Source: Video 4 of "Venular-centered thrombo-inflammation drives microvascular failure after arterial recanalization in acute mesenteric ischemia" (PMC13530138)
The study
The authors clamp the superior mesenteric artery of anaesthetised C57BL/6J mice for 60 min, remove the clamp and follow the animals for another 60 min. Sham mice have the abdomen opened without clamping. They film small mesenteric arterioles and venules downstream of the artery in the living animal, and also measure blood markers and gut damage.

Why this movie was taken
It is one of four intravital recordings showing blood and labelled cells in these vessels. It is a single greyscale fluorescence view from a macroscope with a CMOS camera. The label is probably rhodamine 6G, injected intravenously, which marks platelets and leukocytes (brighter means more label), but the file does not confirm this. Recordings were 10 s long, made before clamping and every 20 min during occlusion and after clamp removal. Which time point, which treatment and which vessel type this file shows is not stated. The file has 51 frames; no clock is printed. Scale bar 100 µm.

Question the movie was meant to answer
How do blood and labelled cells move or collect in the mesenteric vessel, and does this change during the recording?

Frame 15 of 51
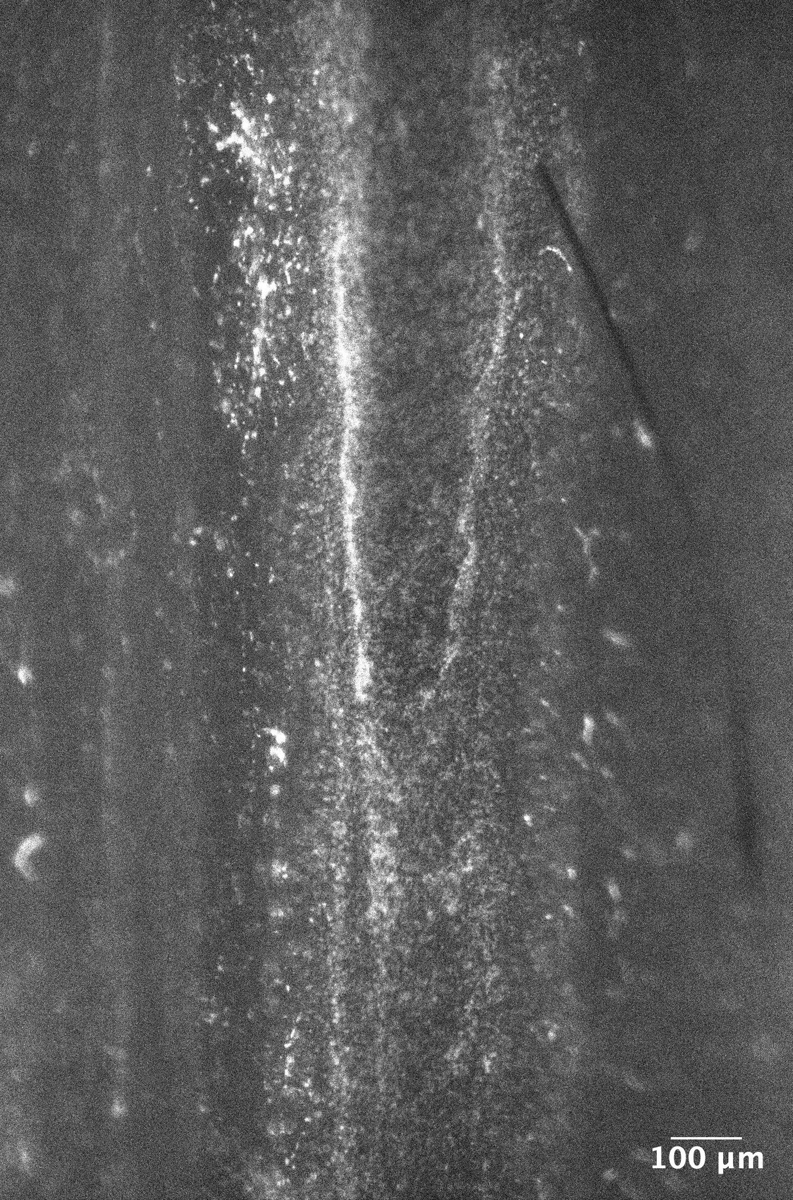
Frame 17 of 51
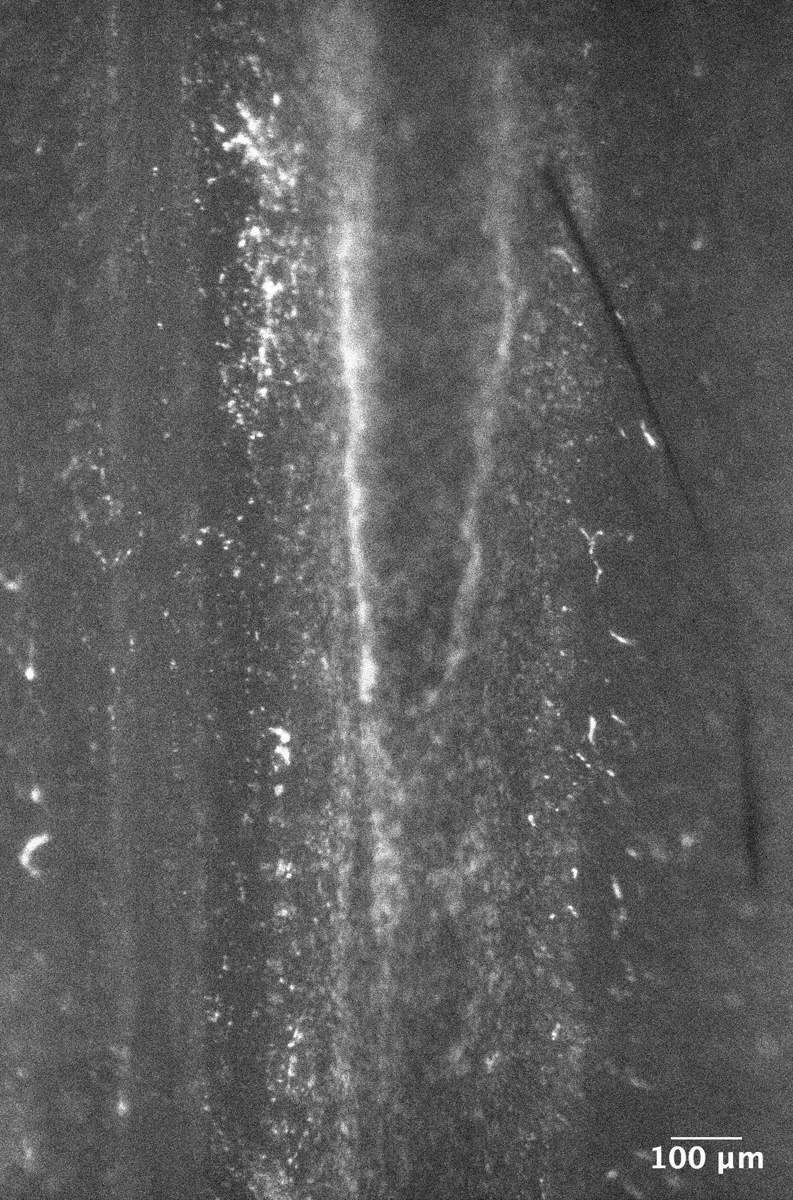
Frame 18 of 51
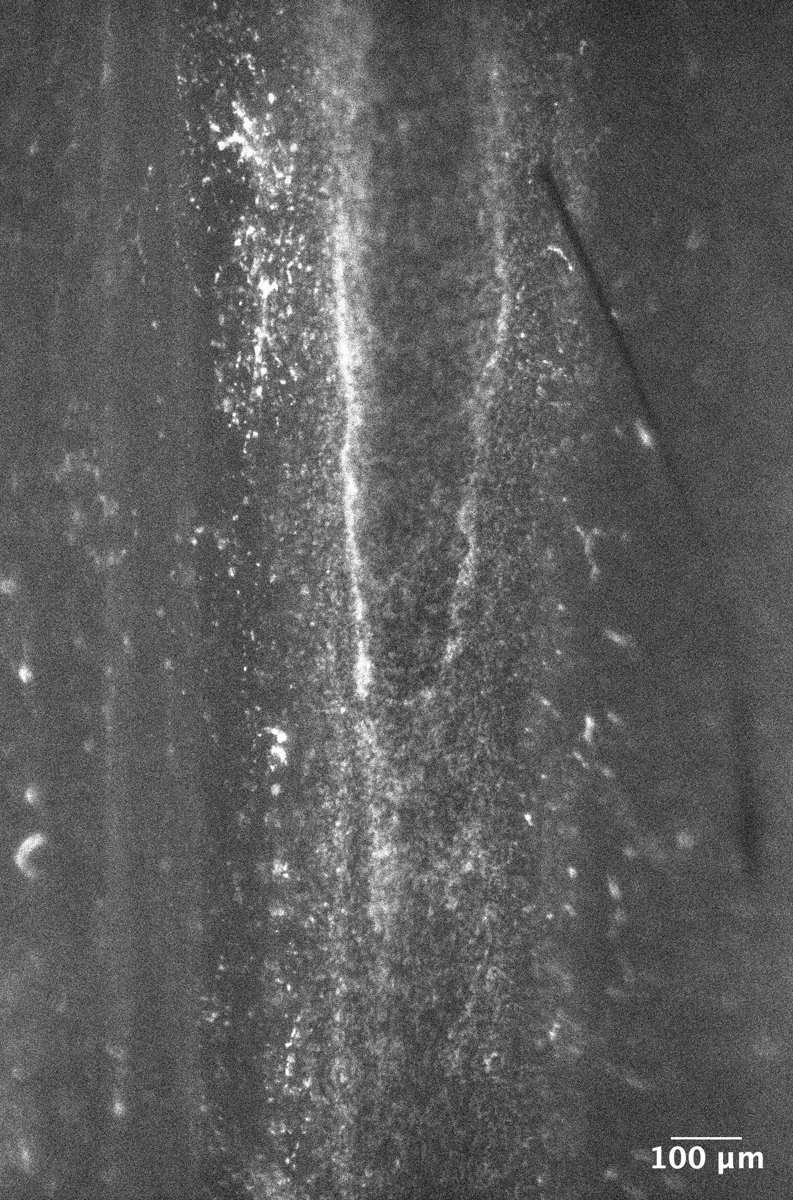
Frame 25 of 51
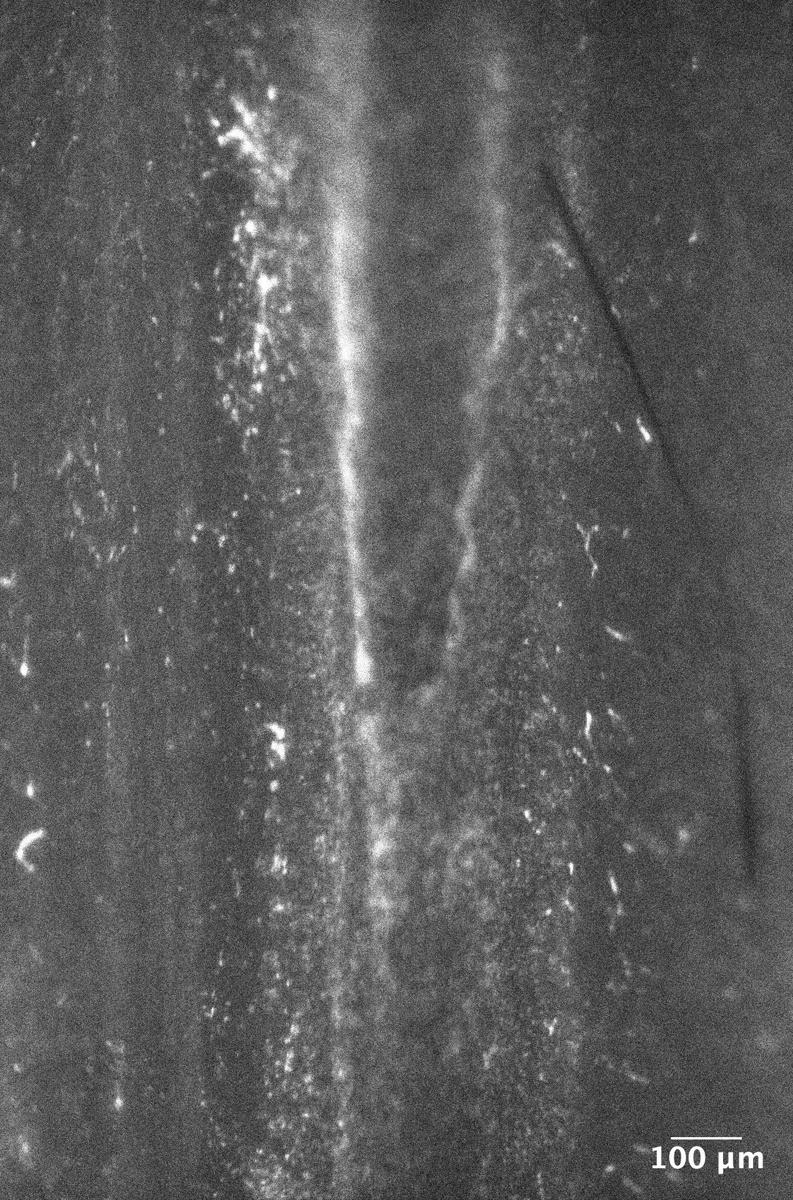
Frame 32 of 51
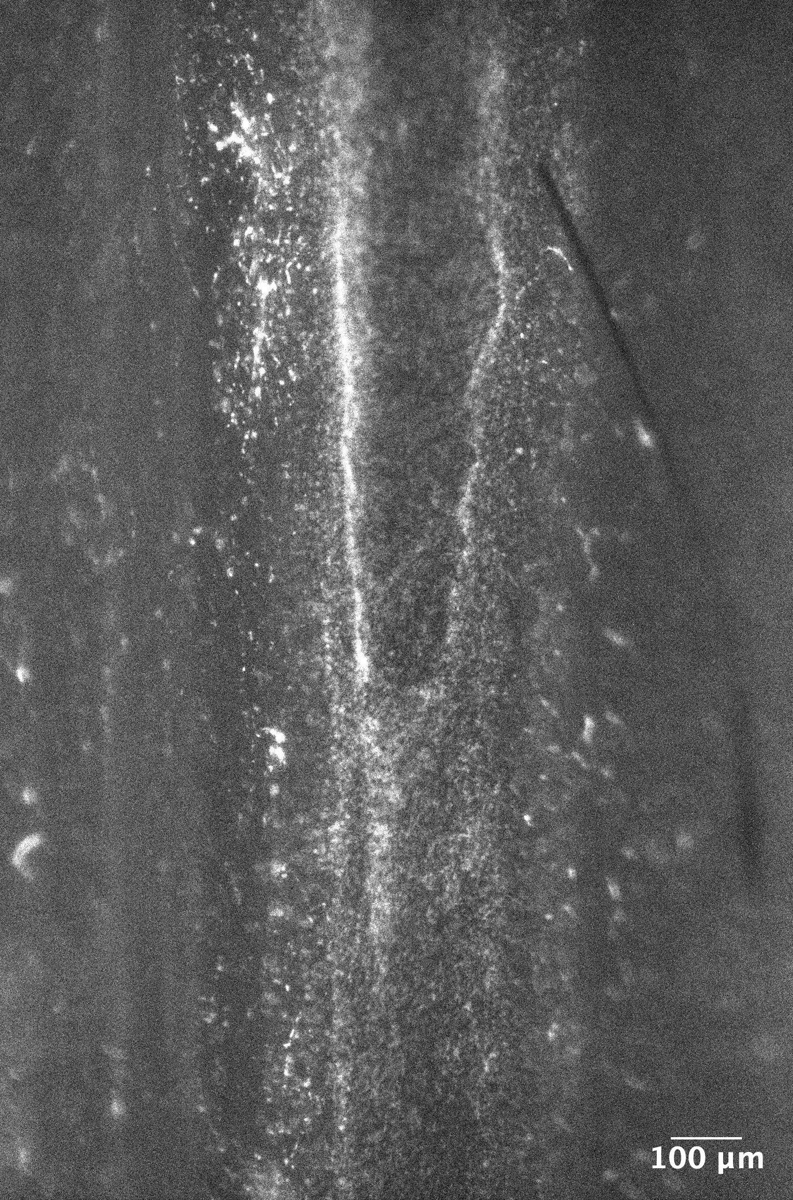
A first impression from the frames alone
The fainter strand folds into a zigzag, looks segmented, then straightens like a buckling cohesive thread. A beaded line becomes a zigzag with bends some 60 µm apart (frames 17-26). It looks like offset segments around frame 28, then smooths to a single step by frames 36-39. The stronger strand stays almost straight throughout. The notes explain this as cells dragged over an uneven core. Inference: independent cells in slow laminar flow should trace smooth streamlines, so repeated folding may mean the cells are linked, for example as platelet strings or a fibrin- or VWF-bound film compressed where flow slows. A viscosity-contrast interface could also deform.

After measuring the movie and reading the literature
Wavy bright line edges a slow, clot-like column
In one mouse gut vein, filmed (by file order) after its artery was reopened, a wavy bright line lies between a slow dark column and faster blood and keeps its bends throughout; at only some bends do grains clearly run past, so a folding thread is not supported, but a creeping film on the column cannot be ruled out.

What was not settled comes first. No single grains were tracked and the file has no platelet, fibrin or VWF channel, so cause and composition are untested. The claim below concerns one strand in one movie.

The first reader saw the fainter strand fold into a zigzag and straighten, and proposed linked cells in a buckling thread. The waviness is real: 4.2-5.6 px RMS from frame 3 on against 1.4-3.0 px for the stronger strand, with opposed bends 57-69 µm apart near frames 20-26. Breathing or focus jumps blur every eighth frame, but bends persist in sharp neighbours. The fold-then-straighten story fails: bends are present from frame 2 to 50, with only a modest amplitude dip at 32-38, and contour length shows no trend, though its scatter is large.

The line sits on a velocity step. The dark column moves 0 to -1 px per frame in mean-subtracted maps, the line mostly -1.5 to -4, and grains outside mostly -4 to -11. The edge of slow, coherent material follows the strand's bumps in 5 of 5 epochs, although bright strand grains partly drive that measure.

Whether grains follow bends has a mixed answer. On the axis they outran 3 of 7 bends in frames 10-32 and 3 of 6 in frames 34-51; the rest were not separable. Four pixels further in, they outran 1 of 7 and three bends outran the grains. At two-frame lag only 1 of 7 survived on-axis. A synthetic control erred by up to about 0.4 px per frame. One bend outran axis grains early. Local slowing along the line occurs in some windows, so local compression is possible.

The best account, at about 65%, is a bright sheared layer on the soft, creeping edge of a stagnant or clotted column. A cohesive skin creeping with that edge (about 20%) fits the inner-lane results and remains open. A free buckling thread (about 7%) is unsupported but not strictly excluded.

By file order this is Supplementary Video 4, SMAO during reperfusion. One of three other movies has a similar rim, smooth and nearly fixed; none shows bending; two of two by-order sham movies lack a rim. The paper reports venular stasis, stable thrombi and an outer thrombus layer, and its source data hold counts, Doppler values and global fluorescence only. A model describes a loose shell deforming more than its core. What is left as new is a modest description of a slowly drifting, wavy edge.

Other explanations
1. Cohesive film or skin on the column, creeping with its bends, loose grains sliding outside it: about 20%. For: bend speeds lie between inner-lane and axis grain speeds at several bends. Against: at y 471 even inner-lane grains outran the bend in frames 10-32; at 508 axis grains did in all three epochs at both lags. No label tests it.
2. Free cohesive thread buckling under compression: about 7%. For: axis estimates slow downstream locally in frames 2-16 (about -8.3 at y 380-450 to -3.1 at 310-380) and in frames 34-51 (-8.0 at 310-380 to -2.3 at 240-310), so local compression is not excluded; other estimates of the same windows differ and have wide intervals. Against: bends present throughout, no arc/chord trend, no clear slowing at the y 470-620 zigzag, grains outrunning some bends.
3. Viscosity-contrast interface instability: about 6%. Against: no sustained growth. A slow core does not exclude it.
4. Focus, breathing or registration artefact: about 2%.
5. Fixed tissue texture: low for bends, which move, but static lines appear in the core-side kymograph and bias unsubtracted core speeds towards zero.

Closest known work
PMC13530138 (source, opened): same vessels, stasis, stable thrombi and outer thrombus layer; left as new here: the wavy, slowly drifting bright edge and its speeds, in one movie.
PMC7224566 (opened, passages only): simulated thrombus whose loose shell deforms downstream more than its dense core, and says quantitative in vivo deformation data are lacking; differs in being a model of a wall-attached thrombus.
PMC4682839, PMC3806794 (search openings only): flow and platelet streams at growing aggregates in vitro. PMC8652131 (search opening only): VWF strings on endothelium. No opened paper shows the same wavy rim; the search was limited to titles and abstracts.

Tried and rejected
Focus/breathing artefact rejected. Straightening rejected. My earlier claim that grains generally pass through the bends was withdrawn after the bend-by-bend test: 3 of 7 on-axis, 1 of 7 in the inner lane, 1 of 7 at lag 2. My earlier claim of no net compression was narrowed: local slowing appears in some windows. First boundary test followed the trace, so it was repeated in a straight band with a shift null. Unsubtracted velocities in MOESM10 were zero everywhere and are not evidence; subtracted core peaks of 0.03-0.10 were uninformative. Single grains were not tracked.

